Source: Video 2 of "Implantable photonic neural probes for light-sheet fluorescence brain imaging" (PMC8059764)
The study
The authors build thin silicon probes that are inserted into brain tissue and emit sheets of 488 nm light, and compare imaging under probe light with ordinary wide-field epi-illumination on the same microscope.

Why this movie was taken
It is the epi-illumination half of a paired recording, with the probe in place but its light off. The sample is a living 450 µm slice, mainly auditory cortex, from an adult Thy1-GCaMP6s mouse, perfused with fluid containing 4-aminopyridine, a drug used to make neurons hyperexcitable. Grey level is fluorescence of the calcium sensor GCaMP6s (brighter when calcium rises) in labelled neurons. Single panel, one focal plane about 60 µm below the slice surface, 20× objective, 100 ms exposure. The probe has two shanks per sheet; they are not labelled in the movie. Playback is accelerated 5×; no clock or scale bar is printed, and the exact duration is not stated. The identification as epi-illumination rests on file order and the look of the frames.

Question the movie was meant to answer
What can be seen of the labelled cells and of their fluorescence over time under epi-illumination?

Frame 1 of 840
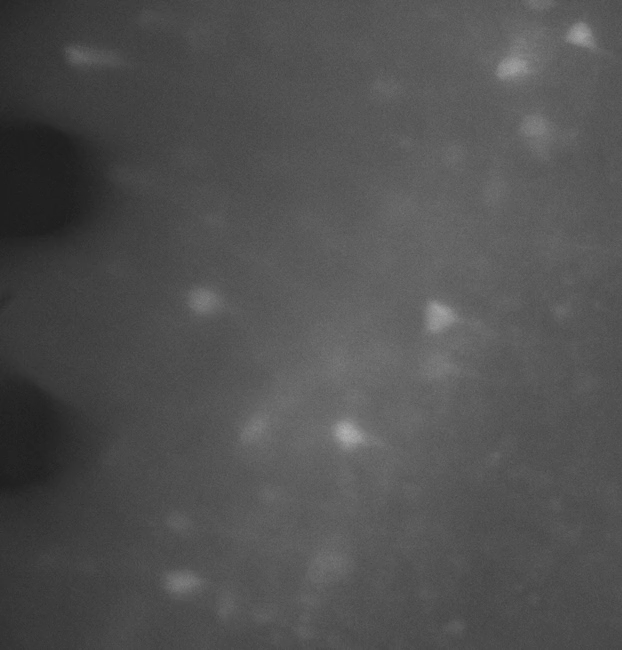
These are excitatory neurons of mouse auditory cortex, kept alive in a perfused slice; the Thy1 promoter in such lines labels mainly pyramidal cells. When a neuron fires, voltage-gated channels admit calcium, which binds GCaMP6s and brightens it. Sensor and cell together take around a second or more to recover, so a spike burst is reported as a slow swell of light. 4-aminopyridine blocks voltage-gated potassium channels, including those that repolarise axons and terminals, so spikes broaden, transmitter release grows and the recurrent network tends to discharge together. The recording asks how much of that activity epi-illumination can resolve.

About ten somata stand out now. Several are triangular and taper into a process pointing away from the two dark, rounded shadows, probably the probe shanks; these look like pyramidal cells with roughly parallel apical dendrites, as expected in a cortical column. Fainter, blurred somata and a diffuse haze come from labelled cells and neuropil outside the focal plane, which epi-illumination also excites.

One frame cannot separate activity from expression: the bright somata may be firing, rich in sensor, or holding high resting calcium after slicing or probe insertion. The haze could likewise include synchronous neuropil activity, so this is only a reference level.

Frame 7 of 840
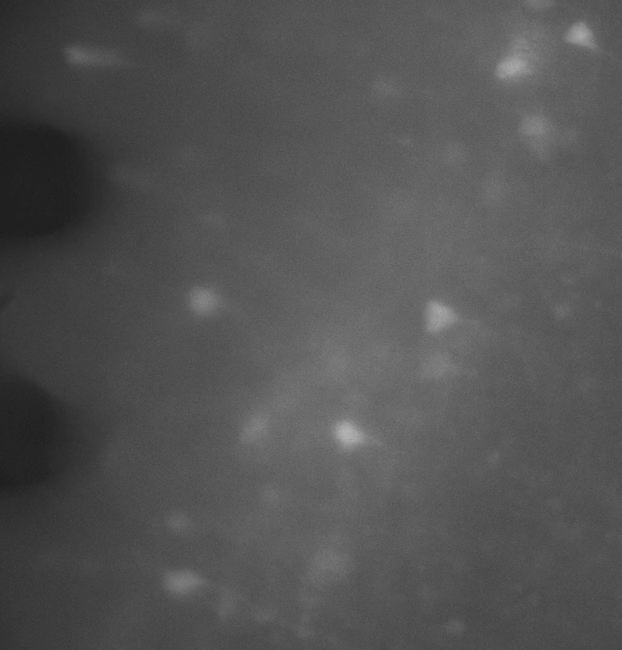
The tissue as a whole begins to gain GCaMP6s signal. The neuropil haze climbs smoothly, by about 3% in the central tissue, and a few somata rise with it: the rounded one between the shanks and the triangular cell most clearly, the brightest soma slightly. The triangular cell barely changes, and no hidden soma emerges. If each movie frame is one 100 ms exposure, this takes about 0.6 s.

A gradual build-up of calcium in out-of-focus dendrites, axons and somata under 4-aminopyridine would look like this, because epi-illumination collects neuropil light from above and below the focal plane. Excitation light still strengthening after being switched on would also lift the whole field, and this short interval cannot separate the two. The rise is gradual, not the abrupt jump expected of a synchronous discharge.

None of the bright somata fades, which slightly disfavours a burst caught in decay, but the interval is short for GCaMP6s and isolated spikes could be lost in the background.

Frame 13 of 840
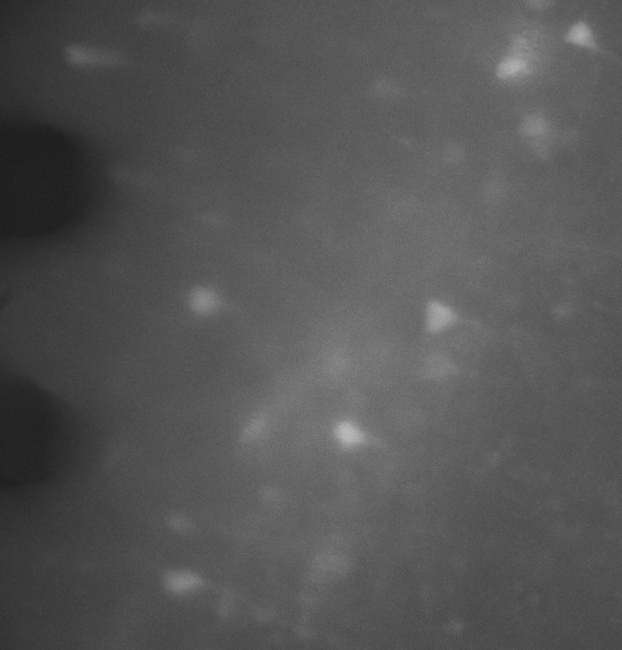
The diffuse signal keeps climbing, so the neuropil haze is about 7% brighter in the central tissue than at the start. The rounded soma between the shanks and the triangular cell, the brightest soma and the broad soma beyond the lower shank strengthen with it, while the triangular cell gains only a little and no dim neighbour bursts out of the background. The rise has now run steadily for about 1.2 s at one exposure per frame.

Slow recruitment of out-of-focus dendrites and axons under 4-aminopyridine would raise haze and somata together in this way. A drifting excitation level remains possible, but it would have to favour the centre, because the edges of the field gain much less. The gradual course does not resemble a sharp network discharge.

The bright somata have not dimmed over a time in which a single burst should have begun to fade. High sensor content, sustained resting calcium or continuing firing therefore explain them better than a burst before the recording.

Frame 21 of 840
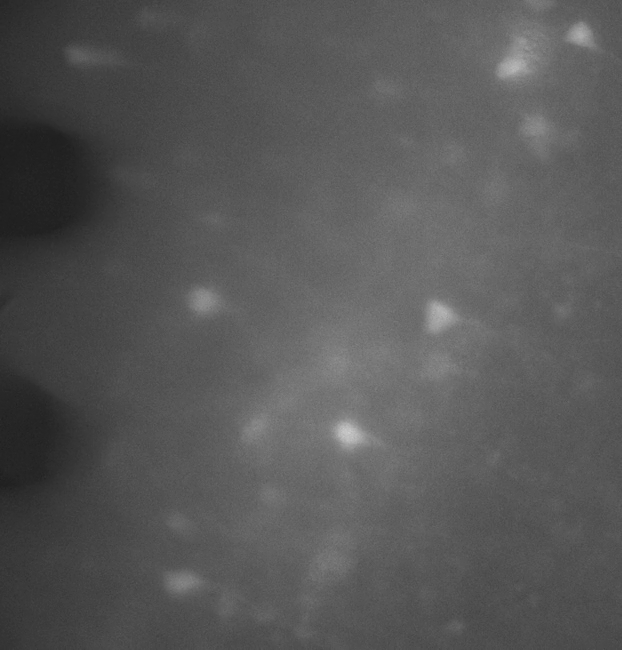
The slow brightening continues and now includes the two most distinct pyramidal cells: the triangular soma and the brightest soma each gain roughly a tenth over the neuropil around them. The central haze stands about 10% above its starting level after 2 s, at one exposure per frame.

The gain is uneven. The broad soma beyond the lower shank has stopped rising, and the blurred cell beyond the upper shank is dimming slightly. Stronger excitation alone should lift every labelled cell, so at least part of the change probably reports calcium in individual neurons. For the haze itself, slow neuropil recruitment by 4-aminopyridine and a changing excitation level are still both possible.

The somata hold their position, so tissue drift is not producing the change. Since none of the brightest cells has faded in 2 s, a single burst before the recording is an unlikely cause of their brightness. In vivo, Thy1-GCaMP6s signals halved in about 0.4 to 0.65 s after activity (PMC4177405).

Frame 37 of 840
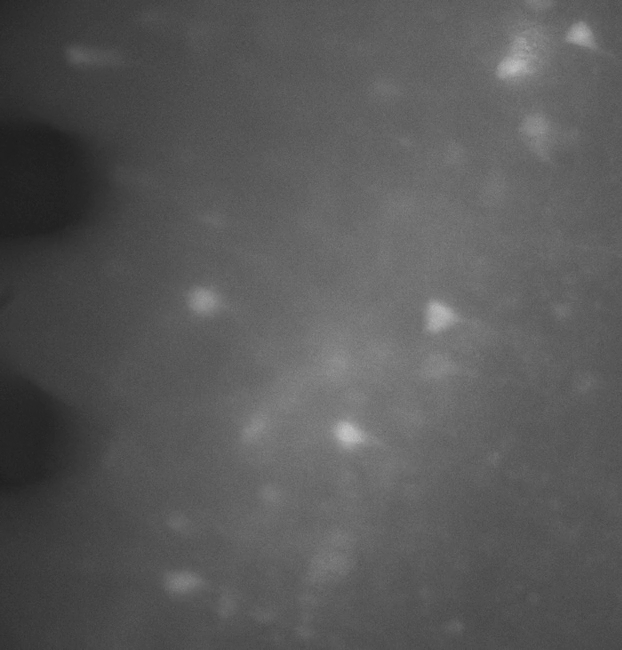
A single neuron now shows a brief calcium event on top of the slow general rise. A faint soma farther out than the triangular cell brightens within about the first half second, at one exposure per frame, then loses roughly half of that gain by the end. This quick rise and slower decline is what a few spikes read through GCaMP6s would give. The blurred cell beyond the upper shank keeps dimming, as a cell clearing calcium might.

The central haze is still rising, but more slowly, and stands about 14% above its starting level. The triangular cell gains a little more, while the brightest soma eases back. These opposite changes argue that the cells are not simply following the illumination. A smooth rise that levels off over several seconds could be neuropil settling into a more active state under 4-aminopyridine, or excitation light stabilising; neither is an abrupt discharge. With about 3.6 s covered, fading from one earlier burst is an increasingly poor explanation for the bright somata.

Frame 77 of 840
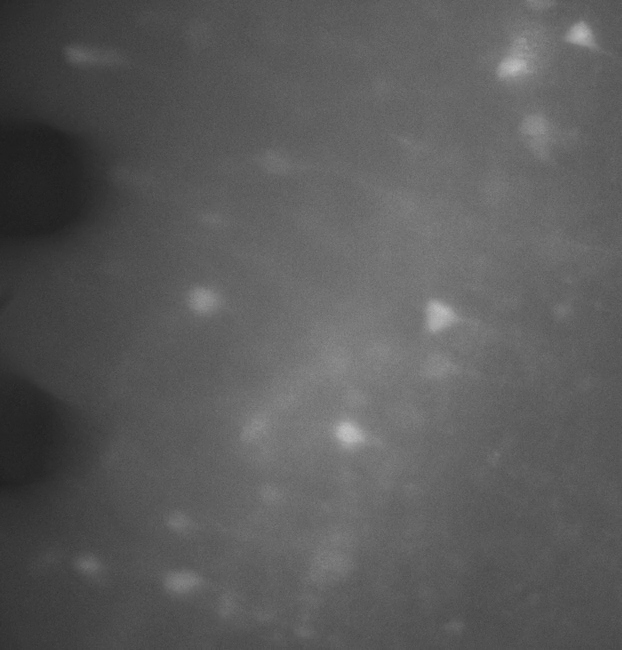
Individual neurons now fire in clearly separate episodes. A small soma beyond the lower shank, undetectable at first, begins to brighten about 1.5 s into the interval, at one exposure per frame, and nears a plateau about 2 s later. Its steady neighbours argue against a focus shift, so GCaMP6s is probably reporting a burst or continued firing that admits calcium faster than the cell clears it. A blurred neighbour farther toward the field edge follows. At the very end a second soma emerges between the upper shank and the tissue centre, with a faint process extending away from the shank.

The triangular cell and its process brighten briefly and fall back, which shows that this persistently bright cell is also active. The faint soma beyond it fades, as does a blurred soma between the upper shank and the far bright group, as expected when calcium is extruded.

The haze creeps up only about 3% more. Staggered onsets suggest scattered firing under 4-aminopyridine, and quiet labelled cells can evidently be invisible under epi-illumination until they fire.

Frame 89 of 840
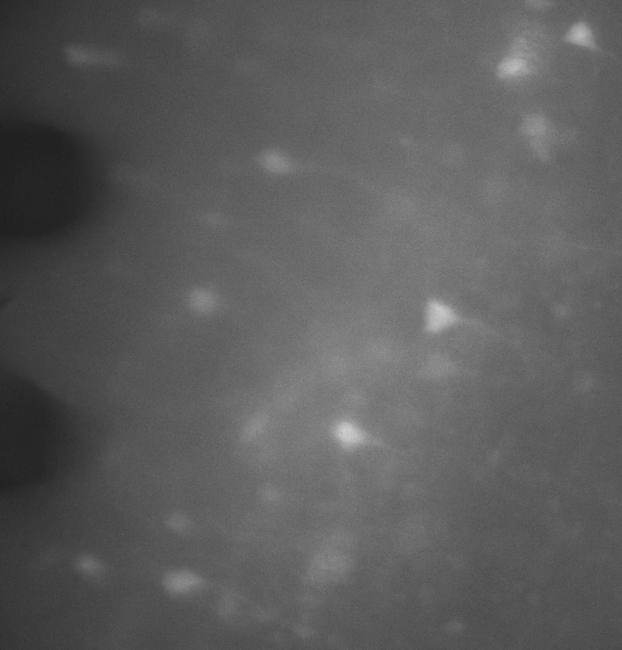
Several neurons are recruited within a couple of seconds of each other. The soma between the upper shank and the tissue centre, only emerging before, climbs throughout, at one exposure per frame about 1.2 s, so it probably fires repeatedly and adds calcium faster than pumps remove it. Its process is already close to its peak while the soma is still rising, as expected if calcium builds faster in a thin dendrite. Two broad, blurred patches beyond the brightest soma, on its side away from the upper shank, brighten at the same time; they are probably deeper somata or dense neuropil.

The triangular and brightest somata each gain about a tenth. Back-propagating spikes would carry calcium entry into their processes, and 4-aminopyridine can favour this by blocking dendritic A-type potassium current.

Meanwhile the rounded soma between the shanks and the triangular cell loses about a quarter of its signal, so firing there has probably thinned. The haze rises only another 1 to 2%, so this is partial recruitment, perhaps with shared excitation, and not a common discharge.

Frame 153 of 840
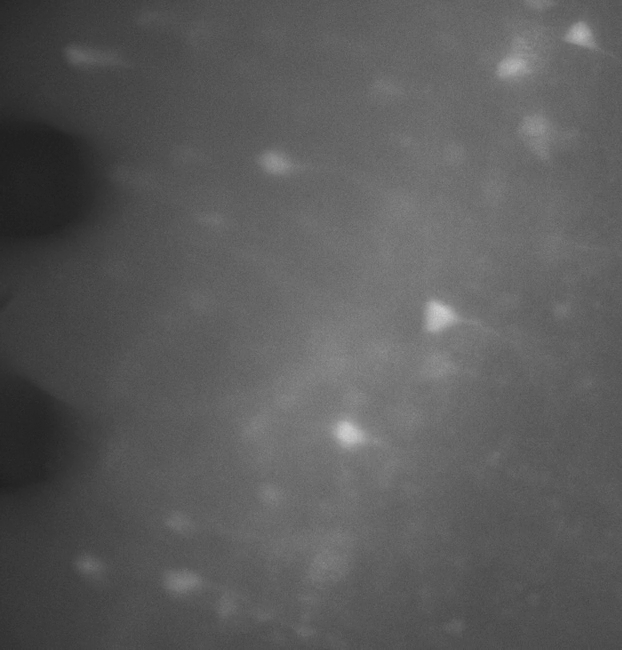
The rounded soma between the shanks and the triangular cell is now recovering from a calcium load. Its GCaMP6s signal falls smoothly from the start and has almost merged with the haze by the end, while the triangular cell and brightest soma stay steady and sharp, so a focus shift is unlikely. At one exposure per frame the fade takes several seconds, slow for isolated spikes; probably firing stopped or thinned after a large load, and pumps and exchangers cleared calcium gradually.

An elongated soma between the lower shank and the brightest cell holds its signal longer, then fades mostly at the end. The soma between the upper shank and tissue centre stays bright while its distal process becomes harder to follow, perhaps because thin dendrites clear calcium faster. Meanwhile a blurred soma between this cell and the bright group farthest from the shanks becomes visible.

These separate onsets and recoveries, with no surge in the haze, still indicate scattered firing rather than a 4-aminopyridine network discharge.

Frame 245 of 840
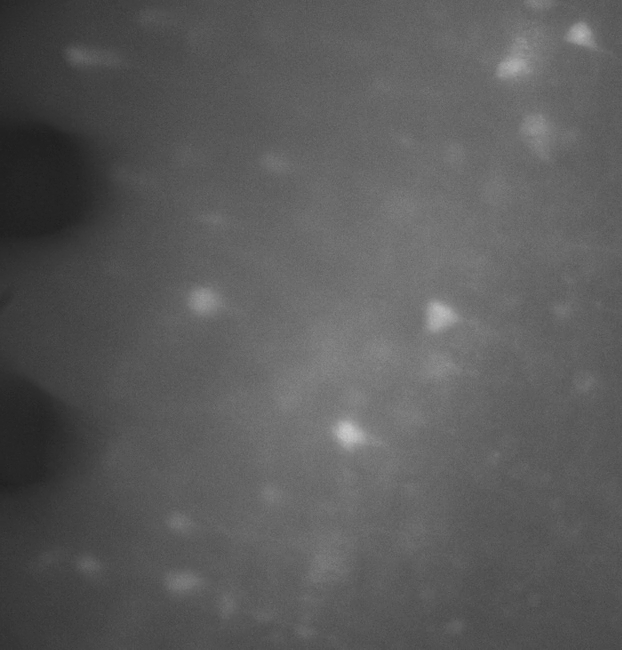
The rounded soma between the shanks and the triangular cell is firing again after its earlier recovery. It stays nearly lost in the haze for about the first second, at one exposure per frame, then regains most of its signal within about 2 s and reaches a plateau by about 4 s. Repeated spiking or sustained depolarisation probably holds calcium entry level with clearance there. That it cleared one load and took on another argues against irreversible calcium overload from slicing or probe insertion.

The soma between the upper shank and tissue centre does the reverse, fading mostly in the second half, and the elongated soma between the lower shank and the brightest cell finishes sinking into the haze. Both are probably extruding calcium as firing thins; bleaching would not spare their neighbours. The triangular cell gives a distinct transient early on, with its process, and then falls well below that peak, so part of its brightness is activity-dependent.

A blurred soma near the field edge beyond the lower shank and a faint one beyond the triangular cell also come up. Without a surge in the haze, activity still consists of long, unsynchronised episodes.

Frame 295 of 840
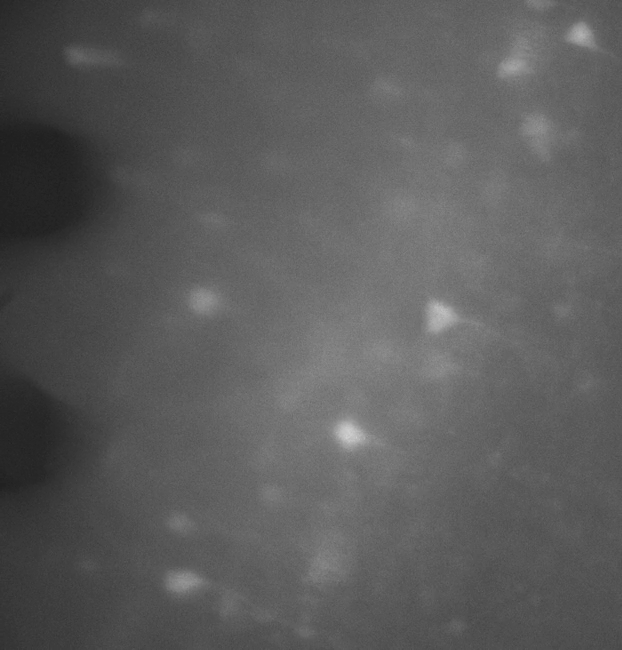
Three of the long-bright pyramidal cells show calcium transients one after another. The triangular cell and its apical process brighten to a peak near mid-interval, then fall back by the end. The brightest soma peaks about 1 s later, at one exposure per frame. The broad, elongated soma beyond the lower shank, dim just before, more than doubles within about 1.5 to 2 s and reveals a long, thin process. Somatic and dendritic signals rising together suggest spike bursts, probably with back-propagating spikes or local dendritic calcium entry that 4-aminopyridine would favour. A focus shift would not produce peaks at different times.

Other cells quiet down: the soma between the upper shank and tissue centre almost disappears into the haze, as does a small soma beyond the lower shank, and one cell in the far bright group starts to dim, consistent with calcium clearance. A blurred cell nearer that group becomes visible again. The rounded soma stays bright, slightly weaker. With no surge in the haze, activity remains staggered; closely spaced onsets do not establish a synaptic link.

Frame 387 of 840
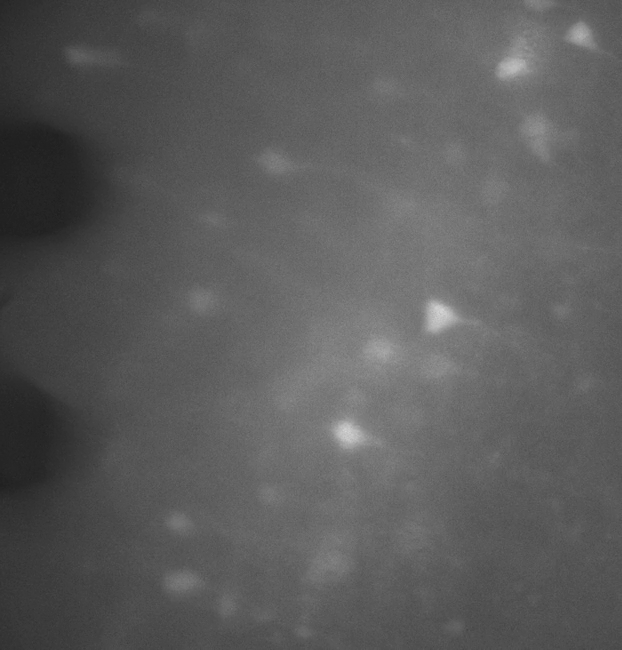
The soma between the upper shank and tissue centre fires again after having almost disappeared into the haze. It stays dim until about the last second, at one exposure per frame, when its process brightens slightly ahead of it. Calcium probably builds faster in the thin dendrite during a spike burst, and the earlier fade was therefore recovery, not loss of the cell or its sensor.

One cell in the far bright group does much the same on a larger scale. It fades to about half over the first 3 s, then more than doubles within about 3 s, so its long brightness reports activity as well as sensor content. Another soma, between the triangular and brightest cells, rises in two steps from near mid-interval, and the triangular cell ends brighter.

Meanwhile the rounded soma dims, mainly late. The broad soma beyond the lower shank shows one more transient and then loses signal along with its process, consistent with clearance. Several increases overlap, which could reflect shared excitation under 4-aminopyridine, but without a haze surge a network-wide discharge is still not evident.

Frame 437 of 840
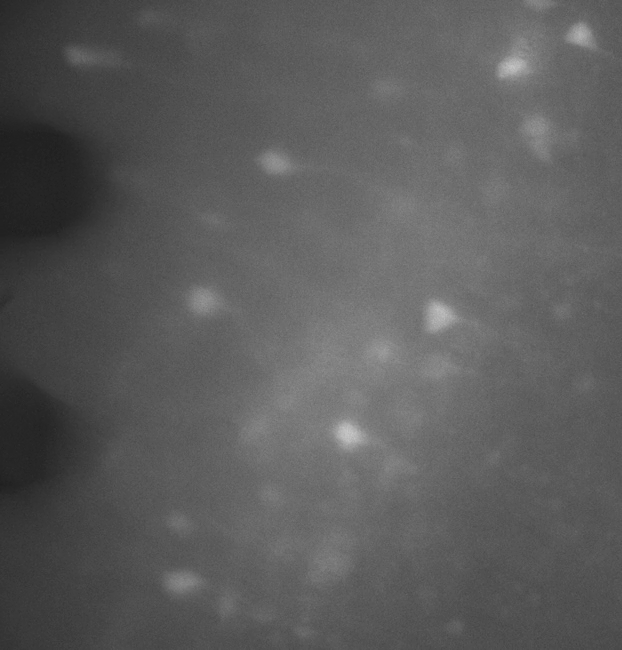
The rounded soma between the shanks and the triangular cell begins another firing episode. It keeps dimming for about 3.5 s, at one exposure per frame, then more than triples within the last 1.5 s. It climbs about as steeply as in its previous onset, so the cell seems to enter a stereotyped active state each time, whatever starts it.

The elongated soma between the lower shank and the brightest cell, quiet since its earlier fade, starts again almost together with it, and a blurred patch beside the brightest soma, on the side away from the shanks, comes up about 1 s before them. This overlap could mean shared excitation under 4-aminopyridine, but timing alone cannot establish a connection.

The soma between the upper shank and tissue centre reaches its plateau, with its process traceable. The broad soma beyond the lower shank gives a transient. Meanwhile the soma between the triangular and brightest cells fades after a brief further gain, a small soma beyond the lower shank dims, and the triangular cell loses about a fifth. These opposing changes suggest, at most, local co-activation, not a network-wide discharge.

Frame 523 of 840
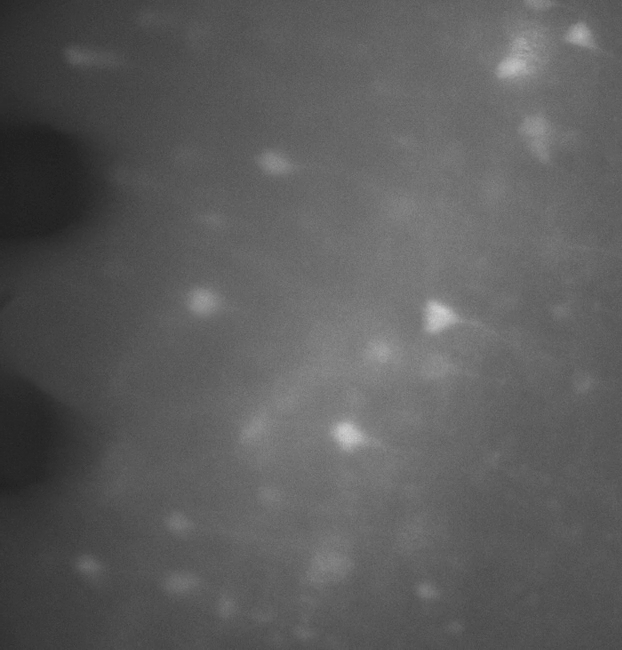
Several scattered neurons start firing close together around the middle of this interval, the most clustered activity so far. The soma between the triangular and brightest cells leads, rising again from about 2 s in, at one exposure per frame. A small soma beyond the lower shank, probably one that faded earlier, follows about 1.5 s later, then another small soma farther toward the field edge, while blurred patches beyond the brightest soma and in the far bright group brighten. The triangular cell, which had sunk to its lowest level, strengthens in the same seconds with its apical process. A faint soma farther out appears last.

Onsets spread over about 4 s fit loosely shared excitation under 4-aminopyridine, though chance overlap remains possible. The haze does not surge, and other cells recover: the broad soma beyond the lower shank dims by about half, the process of the soma between the upper shank and tissue centre weakens, and the patch beside the brightest soma fades as calcium is presumably cleared. The rounded soma stays bright, probably through continued firing. This is partial recruitment, not a network discharge.

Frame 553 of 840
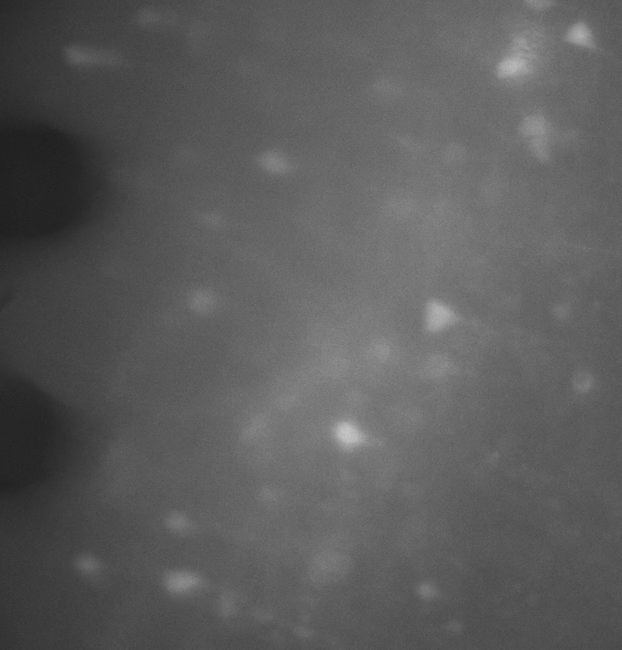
The clustered firing does not build into a network discharge; instead, activity moves to other neurons as some earlier participants recover. The rounded soma loses GCaMP6s signal steadily from the start, and the triangular cell dims mainly in the second half while its apical process sinks into the haze, probably because firing thins and pumps and exchangers outpace calcium entry.

Meanwhile, a broad soma beyond the lower shank, faint at first, brightens near mid-interval, mostly within about 1 s at one exposure per frame, then stays bright. This fits a dense spike burst followed by slow sensor recovery or continued firing. Near the end, a soma farther from the shanks than the triangular cell brightens as a ring around a darker centre, as expected of a largely cytoplasmic sensor excluded from the nucleus.

The brightest soma stays steady, though its process weakens slightly, so a small focus change may contribute to the dendritic fading. With no haze surge, 4-aminopyridine still appears to drive staggered episodes.

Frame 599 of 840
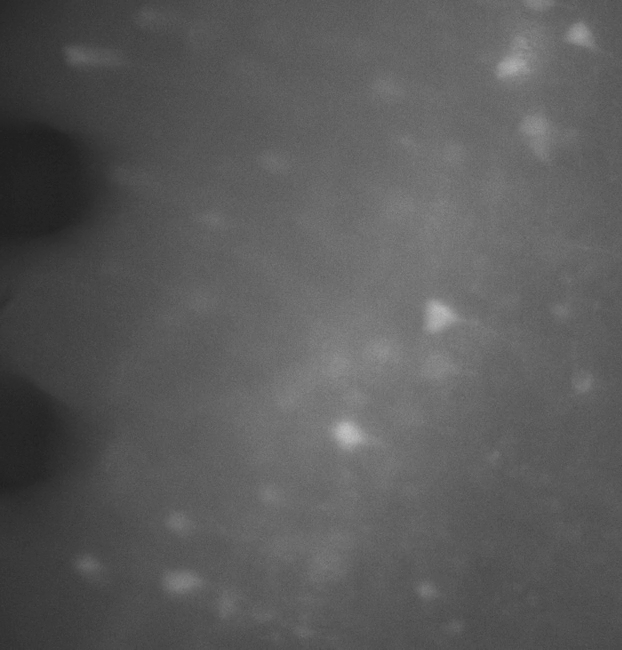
Several neurons leave their active episodes together and clear calcium. The rounded soma and the soma between the upper shank and tissue centre lose GCaMP6s signal in parallel, mostly within the first 2 to 3 s at one exposure per frame. The rounded cell then nearly merges with the haze, while the other remains faintly visible. The elongated soma between the brightest cell and the lower shank follows the same course, and parts of the far bright group dim. An early fall with a slower tail is what pumps and exchangers, read through a slow sensor, would produce once firing stops or thins.

Not all cells go quiet. A blurred soma between the upper shank and the far bright group, and a diffuse patch between the triangular and brightest cells, complete new rises within about the first second and stay up. The soma with a dark centre dims and then brightens again, and the triangular cell and its process show a modest transient.

The parallel recoveries might reflect loss of shared excitation under 4-aminopyridine, but could equally be coincidence. The haze does not surge.

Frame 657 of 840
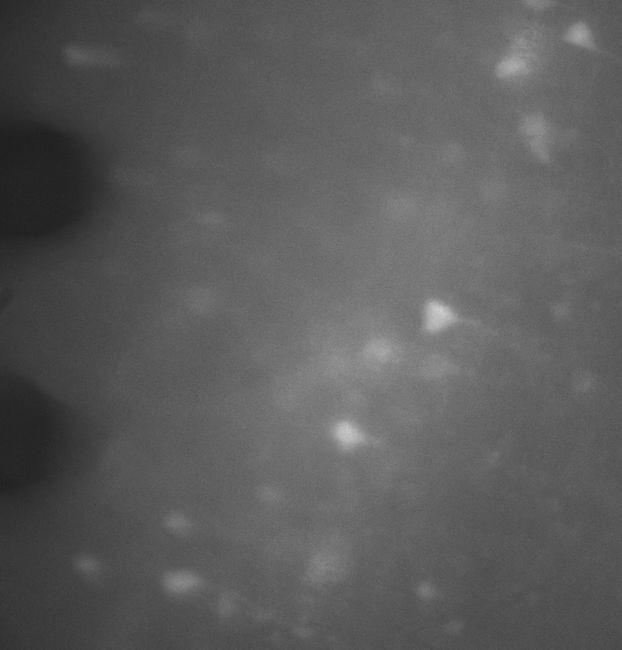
Activity changes hands again: some neurons finish clearing calcium before others are recruited. The soma between the upper shank and tissue centre sinks almost into the haze, and the ring-like soma farther out than the triangular cell loses most of its GCaMP6s signal over about 4 s, at one exposure per frame, probably because firing has stopped or thinned.

A broad, blurred patch beyond the brightest soma then brightens over about 2 to 3 s around mid-interval and stays raised. It is probably an out-of-focus soma or dense neuropil taking on calcium. The broad soma beyond the lower shank brightens at nearly the same time and reveals its process, and the triangular cell gains too. The soma between the triangular and brightest cells climbs over the last 2 s or so, and the rounded soma re-emerges at the very end, so its near-disappearance was another reversible recovery.

These close onsets could reflect shared excitation under 4-aminopyridine, with nearby neuropil perhaps slightly involved. The brightest soma stays steady, arguing against a focus shift, and no widespread haze surge marks a network discharge.

